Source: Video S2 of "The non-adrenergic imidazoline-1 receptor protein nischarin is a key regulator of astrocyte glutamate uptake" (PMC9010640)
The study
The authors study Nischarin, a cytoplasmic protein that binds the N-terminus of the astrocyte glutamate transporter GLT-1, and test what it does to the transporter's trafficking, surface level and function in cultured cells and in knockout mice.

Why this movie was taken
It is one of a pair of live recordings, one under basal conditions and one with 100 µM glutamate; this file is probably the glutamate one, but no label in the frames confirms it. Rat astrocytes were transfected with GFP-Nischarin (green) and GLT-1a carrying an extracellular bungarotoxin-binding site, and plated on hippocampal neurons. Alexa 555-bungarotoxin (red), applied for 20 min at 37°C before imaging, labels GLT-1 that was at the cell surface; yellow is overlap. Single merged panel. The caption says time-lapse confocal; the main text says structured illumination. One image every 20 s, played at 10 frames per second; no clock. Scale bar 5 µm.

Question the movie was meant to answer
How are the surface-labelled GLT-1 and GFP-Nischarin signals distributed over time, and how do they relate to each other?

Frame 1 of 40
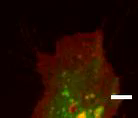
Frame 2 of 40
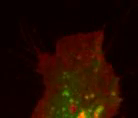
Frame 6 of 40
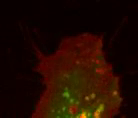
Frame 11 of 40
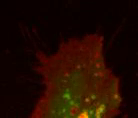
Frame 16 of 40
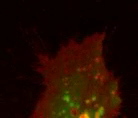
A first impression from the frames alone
Two similar dual-labelled puncta diverge in composition, become more alike, then form one elongated structure. Seen: both puncta look similarly mixed in frames 1-7. From about frame 8 the one nearer the lateral margin becomes Nischarin-rich, clearest in frames 11 and 16-18, while its partner stays or becomes GLT-1-rich. From frame 22 the first regains mixed signal as the two approach, and by about frame 30 they form one elongated structure. Frame 40, which repeats the opening, again shows two mixed puncta, so the similar start is not only poor coding of frame 1. Opposite trends in neighbours argue against uniform bleaching. Guess: cargo sorting between adjacent endosomes, or Nischarin recruitment to one before contact. Focus shifts or colour compression could mimic this.

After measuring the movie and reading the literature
One vesicle briefly loses red beside steady neighbour
In one astrocyte movie, one of two neighbouring vesicles loses about half of its red (GLT-1) contrast for a few minutes and regains it before the two come close; whether its contents really changed is untested, and fusion is not shown.

This is one pair of vesicles in one cell. The test that would decide the biology, raw two-channel stacks with endosome markers, cannot be run here, so cause is untested.

What is seen. Both vesicles begin with similar red (surface-labelled GLT-1) and green (GFP-Nischarin) contrast: ratio 1.16 in the partner, 1.09 in the one nearer the margin. The marginal vesicle then turns greener. Its red excess goes 46, 33, 21 and back to 44 in frames 1-7, 9-12, 17-20 and 21-25, while green goes 46, 48, 56, 54. The result holds for four aperture choices. It is uneven, with a rebound at frames 13-14 and a one-frame recovery at frame 21, and rising red background adds to it. The partner is flat to frame 20; its later brief redness follows the recovery. So the 'opposite trends' of the first reader are not there, though a steady neighbour still rules out bleaching and cell-wide focus.

Picture coding. Colour is stored at half resolution. Luma is nearly flat during the dip, which a pure red loss should not give; this counts against simple GLT-1 loss. On the other side, constant-colour synthetic vesicles passed through 18 noisy encodes never fell below 0.43 red fraction, observed 0.24. Six encoders all weakened a planted dip. Plain compression is thus an unlikely sole cause, but the true export is unknown.

How unusual. In this movie 3 of 11 brighter tracks swing by at least 0.20 in red fraction within 14 frames, and the vesicle in question scores only 0.18 by that automatic measure. In the companion movie 0 of 13 do. Two cells cannot attribute this to glutamate. Colour swings are therefore not special to a vesicle about to meet another.

The ending. The spots close from 1.6 to 0.9 um, cannot be separated in frames 26-28, and resolve again 1.2 um apart at frame 32. Later elongation includes the mass below. Fusion is not shown, and red recovers before the approach, so the partner did not return it by fusing.

Source and literature. The paper shows GLT-1 entering Nischarin vesicles, with red and green unevenly placed in them (Figure 3C), so tilt or depth in a single plane could change the ratio; no such shift was demonstrated (centroid offset at most 0.36 px). Nothing I read there describes this event. Two-colour endosomes that meet and part are known (PMC7194439; PMC9359993).

Verdict: a recorded colour excursion in 1 vesicle, cause open, low interest.

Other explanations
1. Real content change in B before contact, about 30%. For: steady neighbour; the dip is not made by simulated coding. Against: half the final fall and nearly all recovery in single frames; luma almost flat (43.6 to 42.7), whereas a planted pure red loss lowers luma from 38 to 30 uncompressed and 33 to 29 compressed, so the change would need a matching green rise; B is not exceptional among tracks here; n = 1.
2. Colour coding or export artefact, about 25%. For: colour is stored at half resolution, colour changes in steps at block borders, flat luma. Against: 18 encodes of constant-ratio puncta with added noise never fell below 0.43 red fraction (16 in a check), observed minimum 0.24. A planted dip is weakened or lost by all six encoders (0.36-0.50 in f17-20), so simple encoding tends to hide dips, not to make them. The true export chain is unknown.
3. Partner returns cargo to B by fusion: contradicted by timing and separation. B recovers at f21 with centres 6.7 px apart, and the lobes are resolved again by f32.
4. Bleaching or cell-wide focus: rejected. Frame means are stable from f2 (red 32.1-33.7, green 10.3-10.9) and A is flat until f20.

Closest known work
Nearest: PMC7194439 (opened, passages). Live HeLa cells with EEA1-GFP and EGF-Cy3: vesicles contact, unite into two-domain hybrids and later segregate. Same: two-colour endosomes meeting and parting. Differs: other cargo and marker, many events, union shown.
PMC9359993 (opened, passages). Rab5/Rab10/Rab11 vesicles kiss-and-run on SNX1 sorting endosomes with gains and losses of cargo signal during contact. Differs: here the colour change comes before contact.
PMC9010770 (opened, passages). Two-colour ratiometric measurement of endosome fusion for GLUT4; different cargo and method.
PMC9010640 (source, opened). Same labels; does not describe this event in the parts read.
PMC4915597 (search result only, not opened): glutamate disperses surface GLT-1 clusters.
Left as new: only one unexplained colour excursion in a GLT-1/Nischarin vesicle.

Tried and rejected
Constant-ratio encoding: 6 encodes without added noise, 16 with noise, 8 of them encoded twice, 2 lighter ones; none reproduced the dip. Positive control: in a check MPEG-4 q 5 blurred the planted dip and moved its minimum later (0.37 near f22); in a check all six encoders weakened it. So these simulations limit false dips but are poor at measuring real ones. Only the lightest MPEG-4 setting matched the real frame-to-frame colour change (1.57 against 1.53); the others differ.
First tracker merged both spots from f28: tracker failure, replaced by a two-spot fit; that fit loses A after f32. Automatic pair search missed the known pair, so its counts are not used as a null. Automatic tracks are not unique vesicles: all-movie counts include dim and blended spots and fragments, and companion tracks break near frame 19, which is why equal 14-frame windows were used.

